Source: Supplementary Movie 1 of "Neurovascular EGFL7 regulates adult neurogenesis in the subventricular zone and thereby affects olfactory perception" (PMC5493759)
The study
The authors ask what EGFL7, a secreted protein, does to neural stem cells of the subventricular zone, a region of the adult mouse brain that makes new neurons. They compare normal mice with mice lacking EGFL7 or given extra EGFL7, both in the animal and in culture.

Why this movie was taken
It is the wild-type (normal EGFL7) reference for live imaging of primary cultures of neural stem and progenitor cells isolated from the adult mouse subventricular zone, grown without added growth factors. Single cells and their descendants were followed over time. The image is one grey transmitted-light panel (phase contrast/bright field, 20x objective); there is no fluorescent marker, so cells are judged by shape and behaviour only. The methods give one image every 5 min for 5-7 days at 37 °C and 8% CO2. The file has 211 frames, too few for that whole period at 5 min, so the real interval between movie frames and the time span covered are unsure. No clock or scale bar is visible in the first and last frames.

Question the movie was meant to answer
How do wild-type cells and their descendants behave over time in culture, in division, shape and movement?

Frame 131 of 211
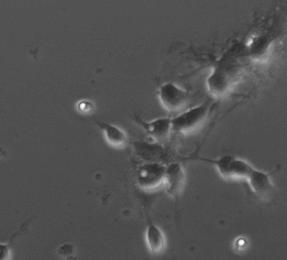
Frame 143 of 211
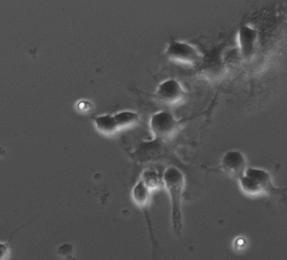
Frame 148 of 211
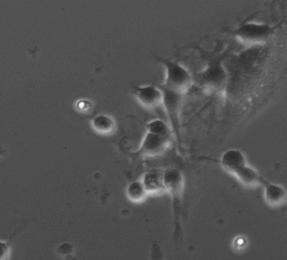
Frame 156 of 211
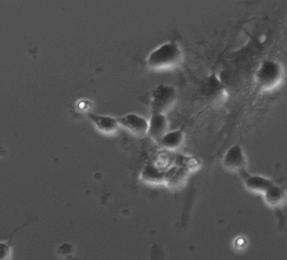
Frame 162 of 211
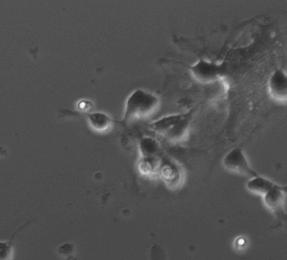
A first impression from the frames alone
Division falls sharply after the burst, and the one clear late division is on the flat cell. Seen: counts rise from about three cells to about twelve by 131 and fifteen by 148, but only the division at 168-169 is clear afterwards. The earlier sister interval was about 22 frames, so a population cycling at that rate should have divided several times in the remaining frames. Established: transit-amplifying progenitors make a limited number of divisions before neuroblast production. Inference: most cells may have left the cycle nearly together, through an inherited division limit, medium exhaustion, or the stress that appears at about the same time. The late division on an astroglia-like cell raises the possibility that this contact sustains cycling, but a single event cannot show it.

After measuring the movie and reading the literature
Brain progenitors divide in rounds, then mostly stop
In one small family of mouse brain progenitors filmed in a dish, division came in rounds and then fell to one clear and one probable late division, the second away from the large flat cell, which fits the known limited division of these cells and does not show that the flat cell keeps them dividing.

The cause and the cells' identity cannot be tested in this unmarked movie, and there is no second wild-type movie. One part of the finding also weakened on inspection: the clear late division at 168 is probably not the only one.

What is seen, in this one clone, is a marked slow-down. A mitotic pair appears at frame 74, both daughters divide at 95-96, and at least four divisions fall between 116 and 122. The cycle is about 21-26 frames. In the 87 frames after 124 I find one clear division, at 168-169, and one probable, at 146-147, where a single cell followed from 121 becomes two small bodies. About 8 cells at 115 become about 14 at 131 and remain about 13 at 211, although some die or leave. Of six individuals followed, four outlast the earlier cycle undivided, for 44 to 84 frames, and two are the late dividers. The stop is therefore strong but incomplete.

The flat-cell idea is not supported. The probable division at 146-147 was off the thick flat cell. The cell that divided at 168 had most likely been off it at about 151-160 and landed at 161-163, seven frames earlier. It had been near it before 143, so earlier contact cannot be dismissed. The resident compact cell showed no clear division.

Stress is a fair rival: vesicles appear in one cell from about 128 and degenerating cells by about 150. Against it, cells still divide afterwards. In the equally long movie without EGFL7, five mitoses occur in frames 199-208 among dead cells, while one detached cell stays single from 126 to 210. That favours lineage age over culture age, but dish and genotype differ.

The paper cites this movie for progenitors that make neuroblasts after a limited number of divisions. Its only tree is from the knockout and has the same shape. It gives no wild-type division count. The nearest study, PMC9013340, found synchronised rounds, 17-22 hour cycles, usually one or two rounds, and neuroblasts from the final division. At an inferred 34-48 minutes per frame the timing here is comparable.

What is left as new is small: the timing of the drop in one clone and one or two stragglers. This is an ordinary example of a known lineage, not evidence that a flat neighbour sustains cycling.

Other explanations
1. Medium exhaustion or stress stops division. About 8%.
For: vesicles appear in a lower-left cell from 128-132 and degenerating cells are present by about 150, so stress overlaps the slow-down.
Against: divisions at 168 and probably 147; five mitoses at the end of the equally long EGFL7-/- movie despite dead cells there. Different dish and genotype, so not excluded.

2. Division continues, hidden by overlap. About 5% for a whole round.
For: the probable division at 146-147 was itself missed on first pass; mitoses last one or two frames.
Against: flat count and 4 of 6 followed cells undivided.

3. Flat-cell contact sustains cycling. About 3%.
For: 1 of 1 clear late division is on the flat cell; EGFL7-/- late mitoses are beside one.
Against: 1 probable late division is off it; the likely divider at 168 was off it at about 151-160 and landed at 161-163, only about 7 frames before dividing, although it had lain near it before 143; the resident compact cell shows no clear division; clone age confounds the EGFL7-/- case.

4. The event at 168-169 is two overlapping cells parting. About 20-25% for that event.
For: two cells were stacked at 167.
Against: closed bright ring at 168 and a dim third cell still at the seam at 171-172.

5. The event at 146-147 is overlap with the wandering cell or its tail. About 30% for that event.
For: the wanderer passes at that moment and the area change is weak.
Against: two round cells remain at 151 with the wanderer away.

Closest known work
Nearest: PMC9013340 (opened). Same: adult mouse subependymal progenitors, phase contrast every 5 min for 6 days without growth factors, synchronised rounds, cycles of about 17-22 h, one round in about 50%, two in 33%, three or more in 10-15% of cases, neuroblasts from the final division; also a late-dividing minority (under 10% of dividing cells) with larger bodies and processes. Differs: those are late starters, and contact with flat cells is not the subject of the passages read. Left as new: only the details of this one clone, namely the drop after 116-122 and one clear plus one probable straggler.

PMC4779908 (opened): review, several rounds of amplifying divisions before neuroblasts.
PMC5493759 (source, opened): limited-division statement about this movie.
PMC11584179, PMC4759590 (opened): cycling immature neuroblasts; cycle lengths with growth factors. In the passages read, neither tests this.
Costa 2011 and Ponti 2013 did not come up in the searches and were not read.

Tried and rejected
- My own first reading that no division occurred at 142-150: withdrawn after checks (probable division at 146-147).
- Automatic bright-ring mitosis detectors: unspecific and truncated; not used.
- Dark-area drop as proof of the 146-147 division: too noisy.
- Bright-haloed cell at 150: ambiguous, not counted.
- Two-lobed shape at 192, lower right: read as overlap, not certain.
- Rounded cell at 193: respreads without dividing.
- The flat cell itself dividing at 168: rejected, it stays spread beneath the ring.
- Splicing, drift or brightness change as cause: rejected.

